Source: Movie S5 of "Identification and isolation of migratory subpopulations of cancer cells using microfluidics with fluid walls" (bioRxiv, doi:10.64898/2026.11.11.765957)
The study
The authors jet-print dumbbell-shaped circuits of culture medium under the immiscible oil FC40 in a Petri dish. Two chambers are joined by a narrow conduit (1 mm long, 0.2 mm wide). PC3-eGFP human prostate cancer cells (about 500) are seeded in the right chamber; in the standard assay, medium with 20% foetal bovine serum, the chemoattractant, is put in the left. Cells are filmed to study single-cell movement.

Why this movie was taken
It shows automated segmentation (custom Cellpose-SAM model) and tracking (ImageJ TrackMate) overlaid on time-lapse images, apparently phase-contrast. Three dumbbells, from three experiments, are stitched one above the other. Green marks one cell of interest per dumbbell and its track; the whole green path appears already drawn in the first frame. Purple outlines mark other segmented cells; multicoloured lines are their tracks. Images are hourly; the printed clock runs from 1 h to 60 h. Imaging began after the chemoattractant was added, but the exact clock zero is not stated. Scale bar 1 mm.

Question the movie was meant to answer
How do individual cells move within each dumbbell over time, and how does the path of the green cell compare with those of the others?

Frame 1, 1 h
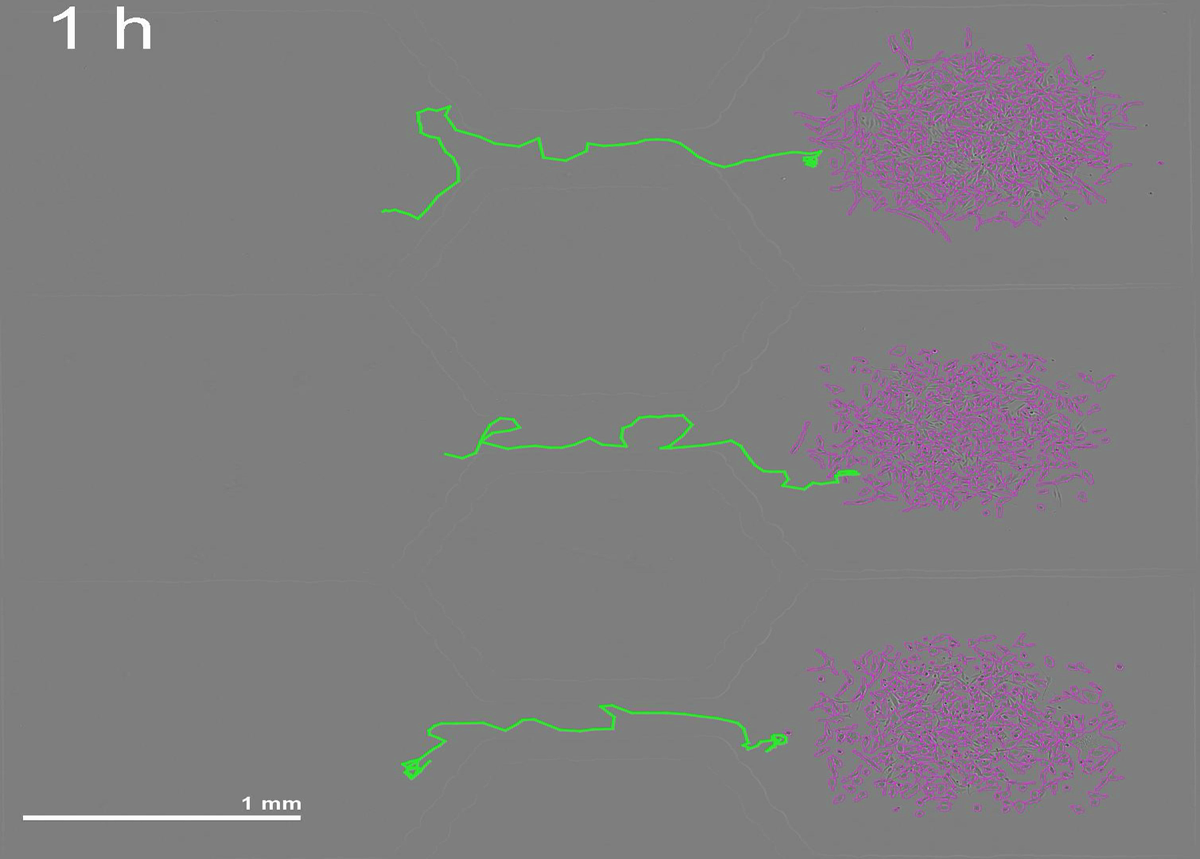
The system is three colonies of PC3 prostate cancer cells, each in one chamber of a dumbbell of medium whose walls are liquid: interfacial tension holds the medium against FC40, and the cells crawl on the dish below. In the standard assay, serum factors diffuse from the opposite chamber through the narrow conduit. A millimetre takes a typical protein hours, so the gradient should build and later flatten. Crawling cells generally extend actin-rich protrusions, grip the substrate through integrins and retract their rear; receptors sensing serum factors could bias where protrusions form. The experiment asks whether individual cells move persistently toward serum, or leave through random wandering, crowding or proliferation.

At 1 h the cells have already attached and spread, since many are elongated or irregular, with a few still round. Each colony is a dense oval, while the conduit and serum chamber hold no outlined cells. In the upper colony especially, many rim cells point outward on several sides, which suggests spreading into free space rather than a shared response to serum. The green paths are future records of one chosen cell each: tangles near the colony imply lingering, and long stretches through the conduit imply persistent crawling. As selected successes, they cannot represent the population.

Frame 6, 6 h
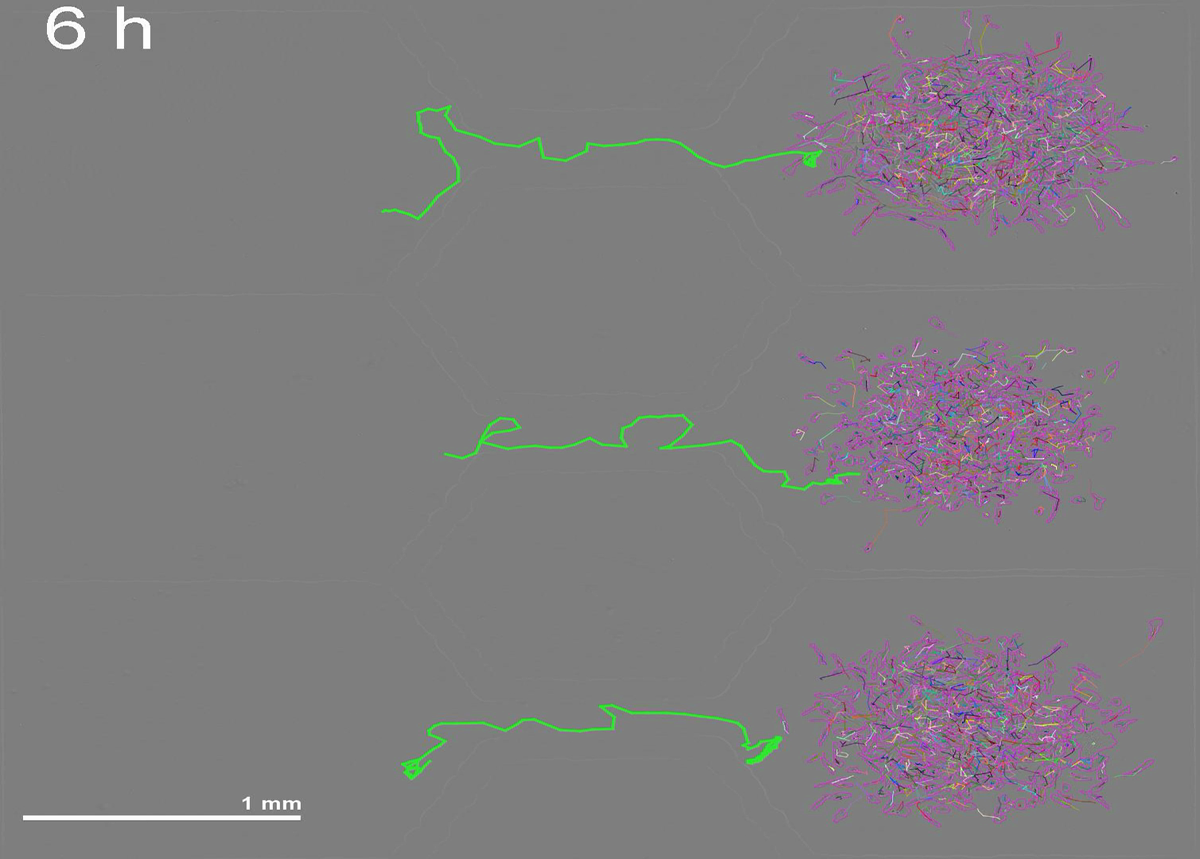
The PC3 cells are now crawling, but as outward dispersal rather than a visible advance toward serum. Cells at the colony edges move into free space on several sides. One leaves the middle colony sideways, and a compact cell at the far edge of the lower colony elongates and travels roughly 0.2 mm in five hours, away from the conduit. Inside the colonies, tracks are mostly short and variously oriented, as expected where neighbours block protrusions; contact inhibition of locomotion probably helps steer rim cells outward. In such dense areas, some kinks may be identity swaps between neighbours.

The selected cells show no special lead in migration yet. All three remain near their starting points, and the lower one, already ahead of its colony, repeatedly changes shape without entering the conduit. So motility is established before any sustained transit begins. Serum factors may still be too dilute or too shallowly graded here to bias protrusion, but the movie does not measure them.

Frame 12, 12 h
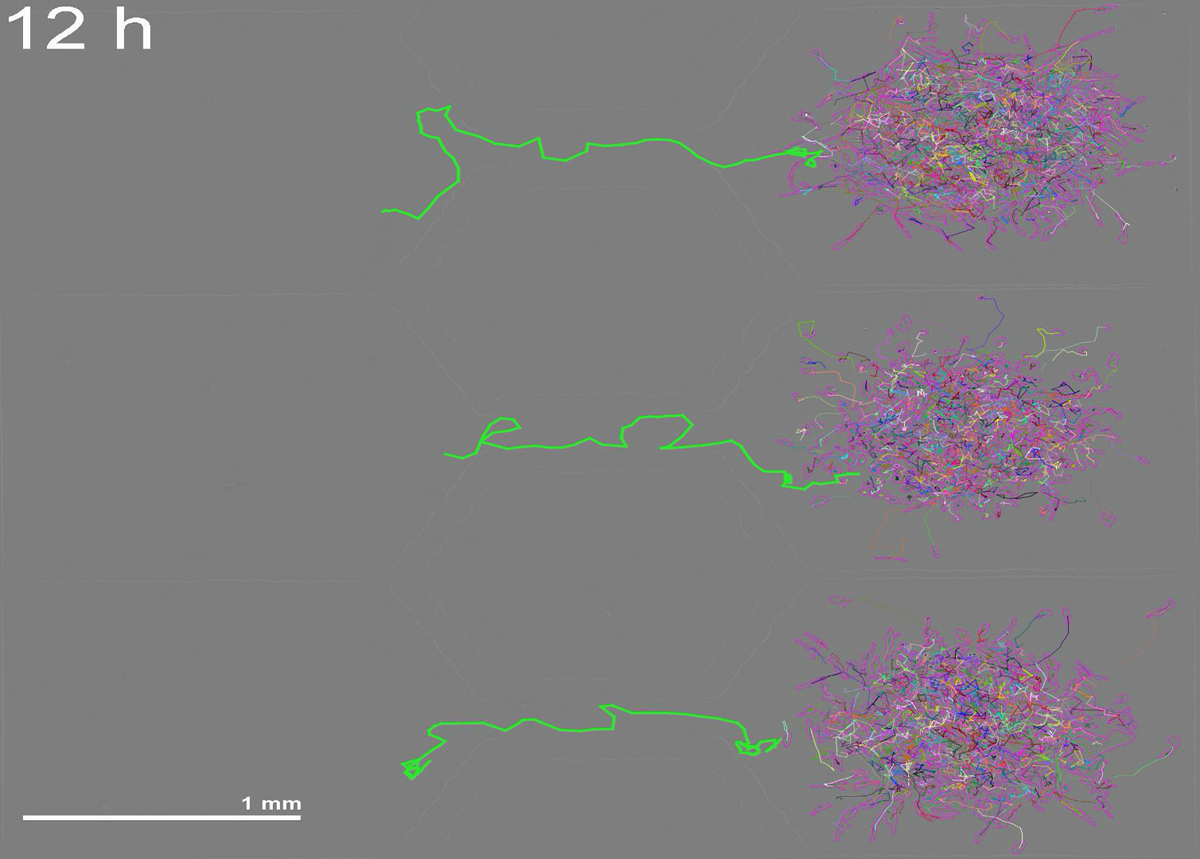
The PC3 colonies keep loosening through individual crawling, and serum still imposes no obvious common direction. Edge cells have moved into free space on most sides: one climbs well clear of the middle colony's flank, while others leave the lower colony sideways or away from the conduit. A middle-colony cell on the conduit side moves outward, then hooks round, so persistence can break down even in open space. Interior paths remain convoluted; their growing density is accumulated history, not evidence of proliferation.

The selected cells now differ. The middle one leaves the colony margin and advances roughly 0.15–0.2 mm toward the conduit, about 30 µm/h on average, then lingers. The upper and lower ones mostly reposition and change shape locally. The middle cell's advance could reflect serum sensing, but escape from neighbours would point it the same way. With no outlined cell yet inside a conduit, intermittent reorientation probably still dominates over sustained directional migration.

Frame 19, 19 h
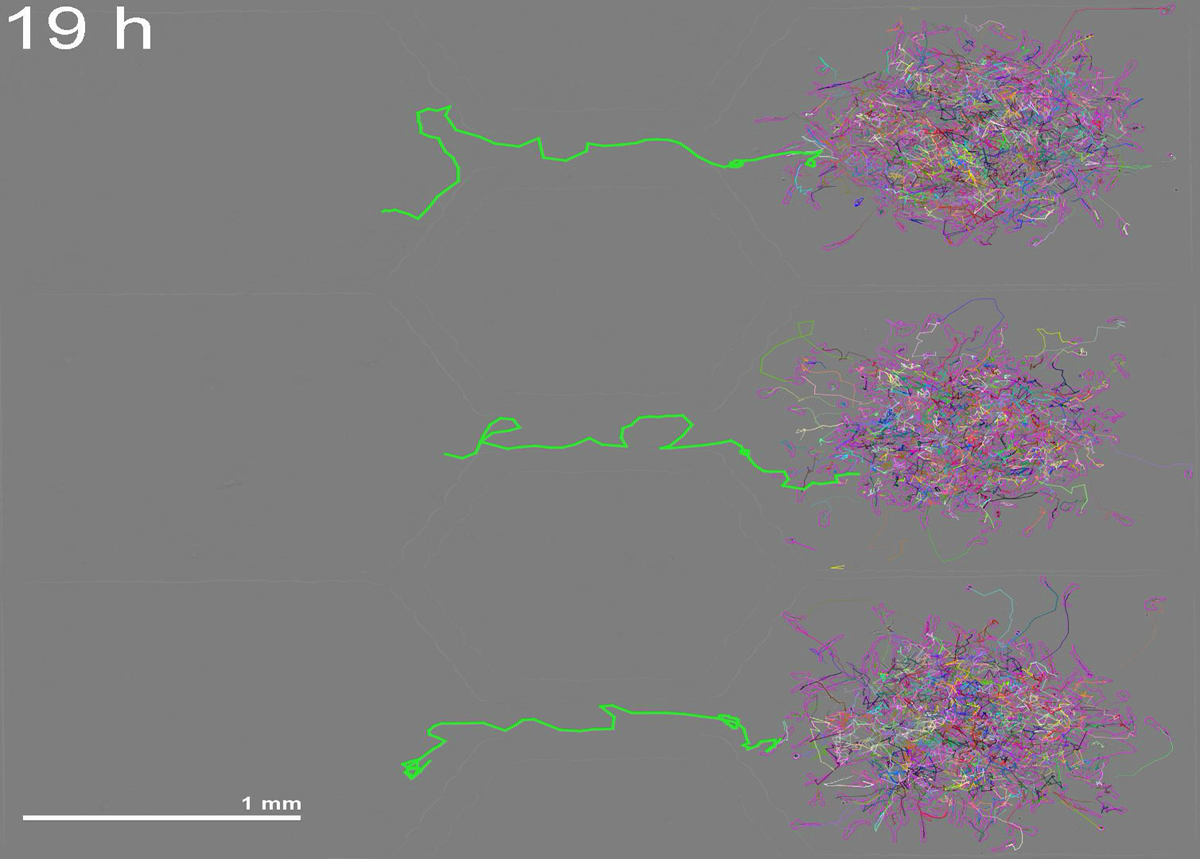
The selected PC3 cells now make sustained advances, and all three converge on the entrance to their conduits, although none is clearly inside. The upper cell ends its long stay at the colony rim and covers about 0.22 mm in an almost straight line, at a fairly even 30 µm/h. The middle cell resumes crawling after its pause, covering almost 0.2 mm. The lower cell sends a long front toward the conduit and stretches to about 0.2 mm by 14 h, shortens to a compact shape by 16 h with little net gain, then leaves its tangle and moves about 0.1 mm. Net rates of about 15–30 µm/h fit crawling; the stretching suggests a front–rear axis stabilised before displacement. A neighbour closes on the lower cell's rear at 14–15 h, so contact may have helped it leave, but its front was already out.

Other cells are just as motile but still disperse widely: one each from the upper and middle colonies runs away from the conduit, and several leave the lower colony sideways. Any serum bias is therefore weak or limited to some cells. A steeper gradient near the mouth could be reinforcing polarity, but open space, and selection of cells that eventually cross, explain these advances equally well.

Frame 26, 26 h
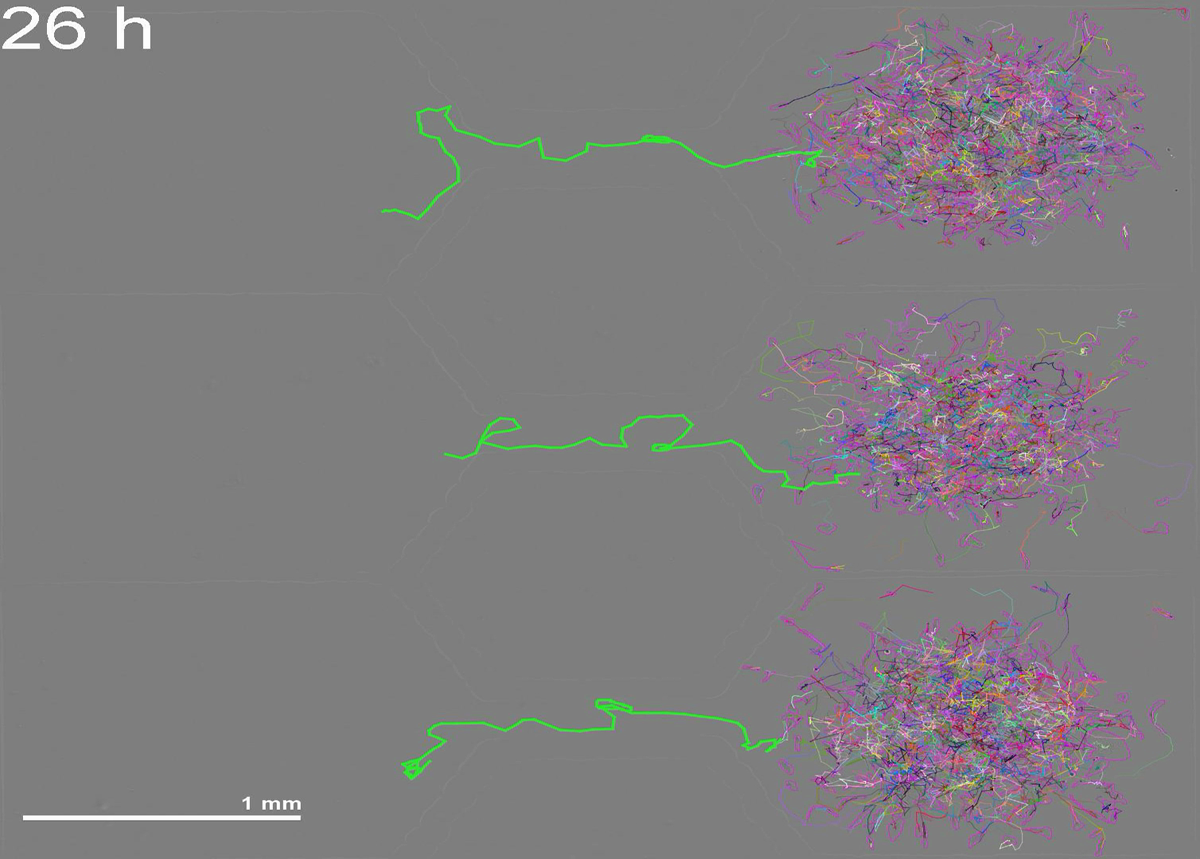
The three selected PC3 cells have now switched from intermittent wandering to sustained transit: all enter their conduits and crawl toward the serum chamber. The upper cell advances steadily, about 0.3 mm in seven hours. The middle one covers a similar distance in one long burst, speeding up from about 30 to nearly 70 µm/h by 24 h and then slowing; from about 23 h it crawls with its flank against one wall. The lower one leads with just over 0.4 mm, near 60 µm/h; around 24–25 h it broadens sideways until it meets its conduit's wall, then elongates again, probably as competing protrusions resolve into one front.

With no other outlined cell beside them, these cells need no pushing or following. Probably Rac-driven actin at the front and myosin contraction at the rear keep one axis stable. A serum gradient along the conduit could reinforce this, but so could the corridor itself. The floor between its visible wall lines is only about 0.13 mm across, two to three cell widths, so a cell easily meets or follows a wall. The FC40 walls are pinned to the dish by interfacial forces (PMC7709972), so they probably mark where usable floor ends.

Elsewhere, cells still disperse in several directions, including sideways along the lower chamber's edge. Directed transit therefore remains exceptional, not a colony-wide response.

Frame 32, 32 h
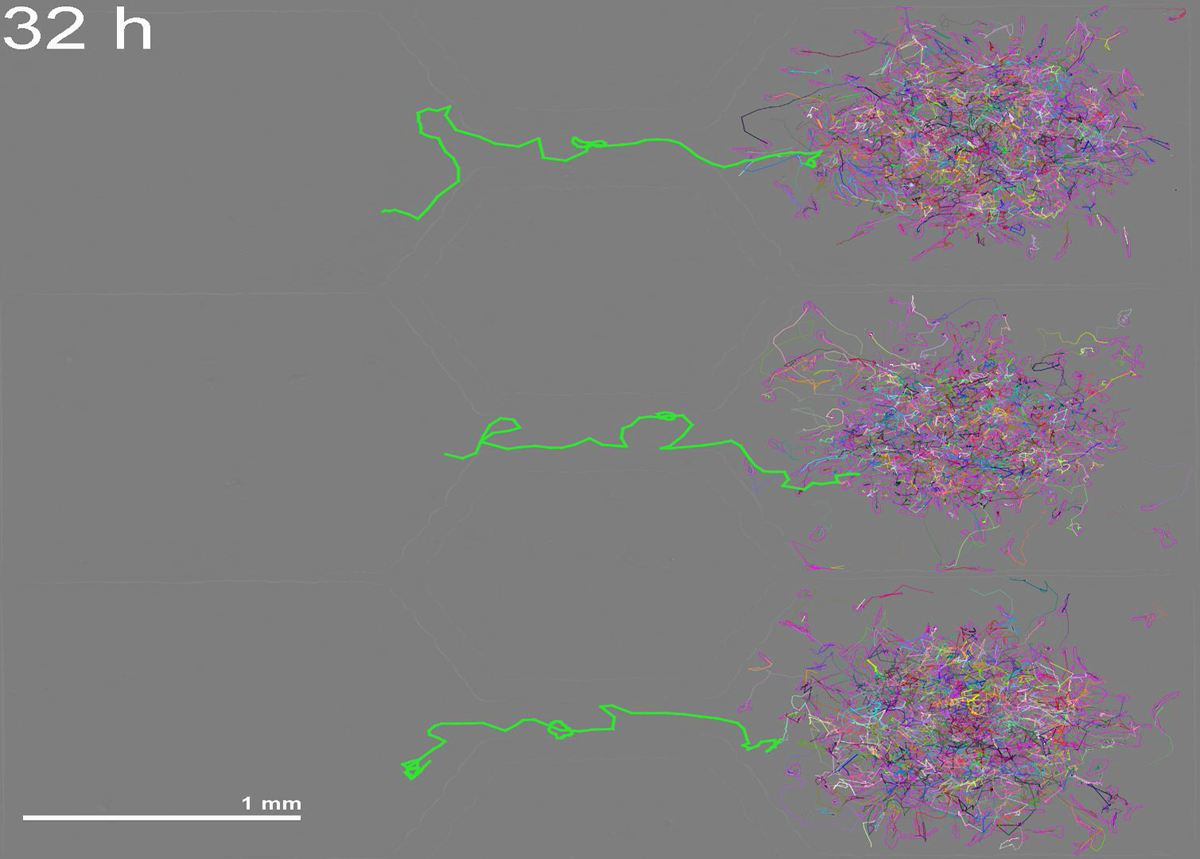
The selected PC3 cells show that conduit transit is persistent but reversible. The upper cell keeps its long axis along the corridor and advances about 0.25 mm toward serum. The middle cell leaves the wall it was following and turns back toward its colony for roughly 0.1 mm until about 29 h, crossing the corridor as it goes. It then swings round and crawls toward serum along the opposite wall, making almost no net progress, so my "sustained transit" at 26 h was premature for it. The lower cell, against one wall at 26–27 h, stalls and broadens, crosses to the opposite wall by 29 h, then repolarises and resumes its advance along it, reaching about 75 µm/h.

With no outlined neighbours there to collide with, a new protrusion may simply outcompete the old front. Wall contact is another candidate: breast cancer cells that reach the end of an adhesive lane lose their front and repolarise toward a free edge (PMC7153896). Here the middle cell was moving along its wall rather than into it, so the trigger stays open. Any serum gradient is evidently not enough to prevent reversal; it may be shallow or flattening by now, but is unmeasured.

Near the upper conduit mouth, another cell runs ahead of its colony, then hooks back around 31 h. Reaching the entrance therefore does not commit a cell to crossing, and dispersal elsewhere remains multidirectional.

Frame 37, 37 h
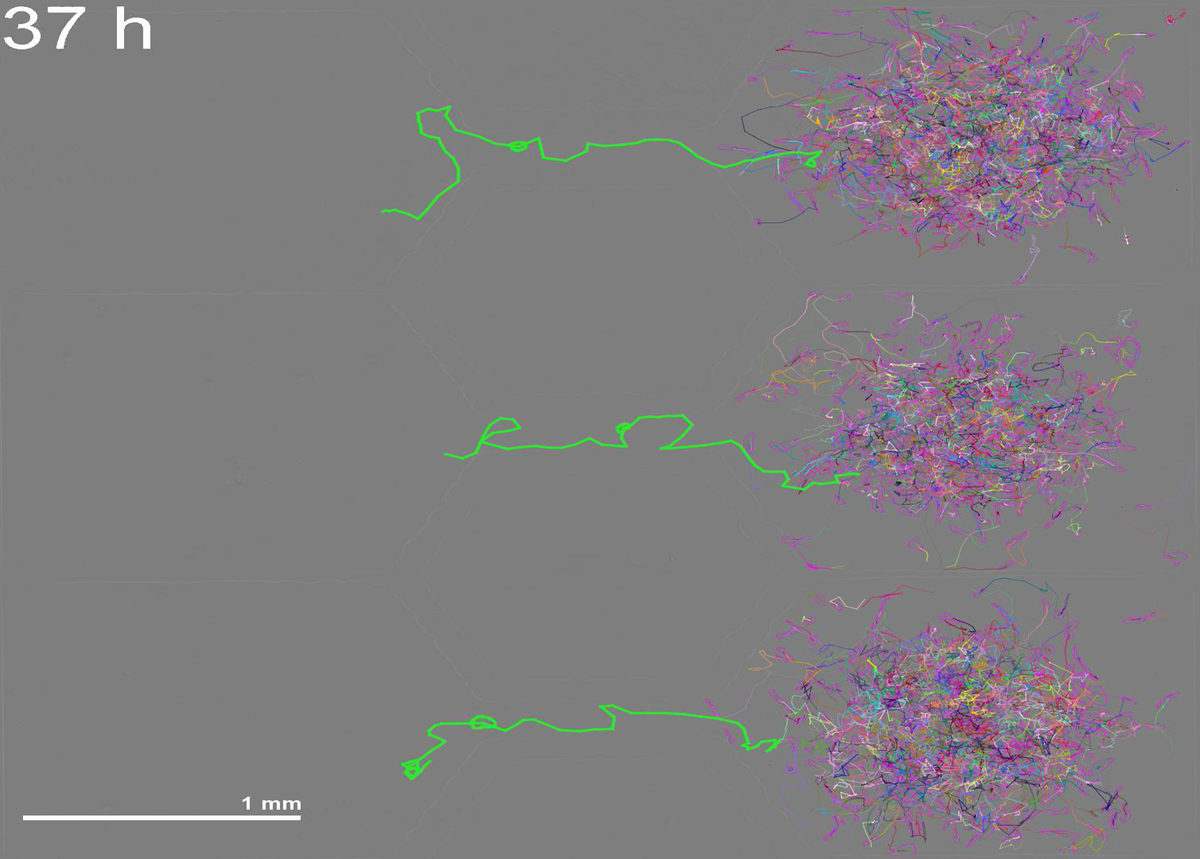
All three selected PC3 cells now hold a net heading toward serum, though each reaches it through repeated reorientation. The lower cell gains nearly 0.3 mm and approaches the serum-side exit, but unevenly: a fast hour of about 100 µm as a compact cell, slower progress while it lengthens, becomes irregular and rounds up, then another fast step. The upper cell crawls obliquely to one wall by 34–35 h, crosses about 70 µm to the opposite wall in the next hour and resumes, gaining roughly 0.25 mm net at about 80 µm/h along its path. The middle cell creeps at about 30 µm/h, following one wall until about 35 h and then drifting off it, so its recovery from the earlier reversal lasts.

This rhythm probably reflects cycles of protrusion, adhesion and rear release, with sidesteps when a lateral protrusion briefly wins or when a wall blocks the old one. Recovery of the same heading could mean weak serum guidance, corridor confinement or intrinsic persistence; selection of successful cells prevents separating them.

An unselected lower-colony cell also moves about 0.1 mm into the conduit mouth, while others still disperse elsewhere, including away from the upper colony's flank.

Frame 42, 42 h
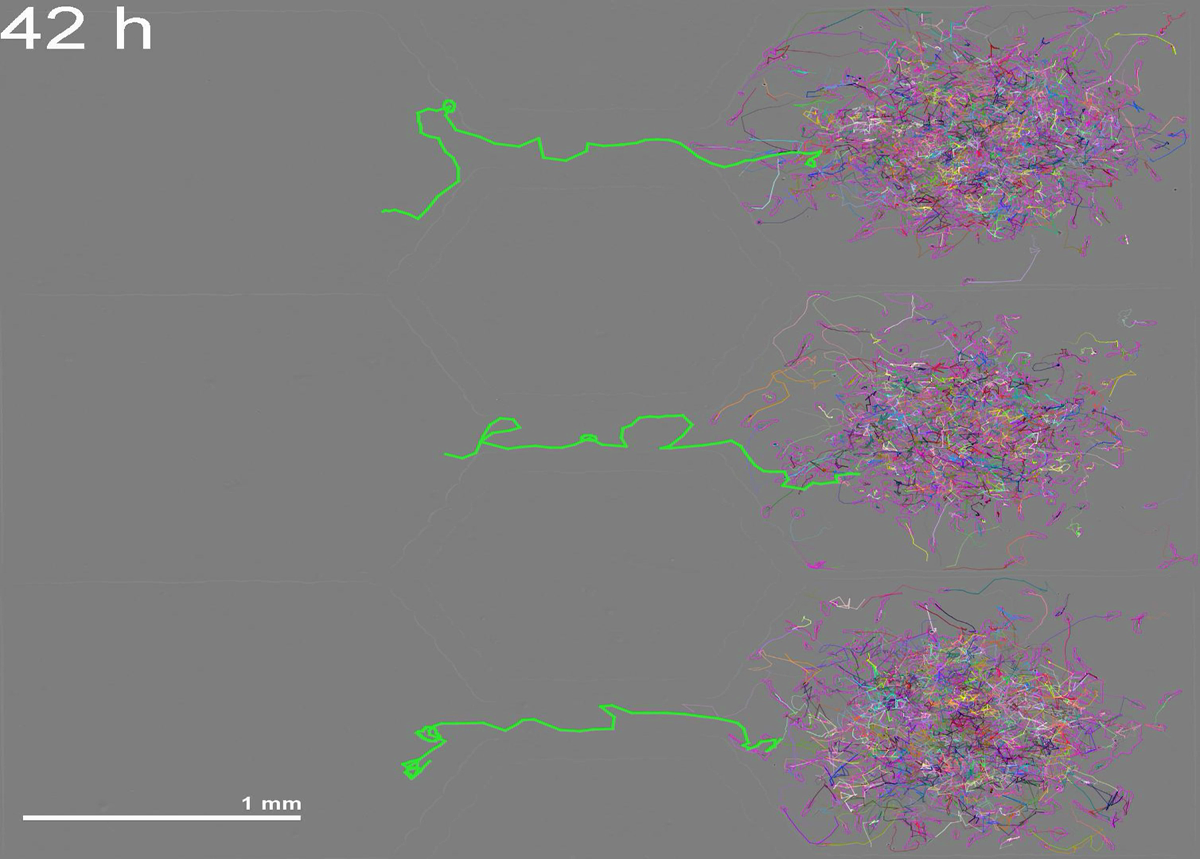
The upper and lower selected PC3 cells have now crossed their conduits and reached the flared mouth of the serum chamber, where their straight runs break down. The lower cell covers about 0.15 mm in the first two hours, then almost stops and stays irregular in outline. The upper cell advances nearly 0.3 mm at 60–90 µm/h but veers into the chamber's flaring wall, where it rounds up and slows to under 40 µm in the last hour. The middle cell first crosses its corridor sideways to the opposite wall, then advances about 0.15 mm.

Loss of persistence at the exit fits several ideas. The corridor no longer limits their routes, the upper cell has run into a boundary, and any serum gradient is probably steepest in the conduit and flatter in the chamber, leaving less to bias protrusions. Near-saturated receptors could do the same, but one stall may also be just another pause.

Unselected cells now test the conduits with mixed success. One from the middle colony travels about 0.25 mm to its mouth, and another in the upper dumbbell gets its front almost 0.1 mm inside. The lower entrant penetrates about 0.1 mm by 40 h, then slides back almost to the mouth by 42 h, so reversal is not peculiar to the selected cells. Elsewhere, one upper-colony cell runs about 0.2 mm along the chamber edge.

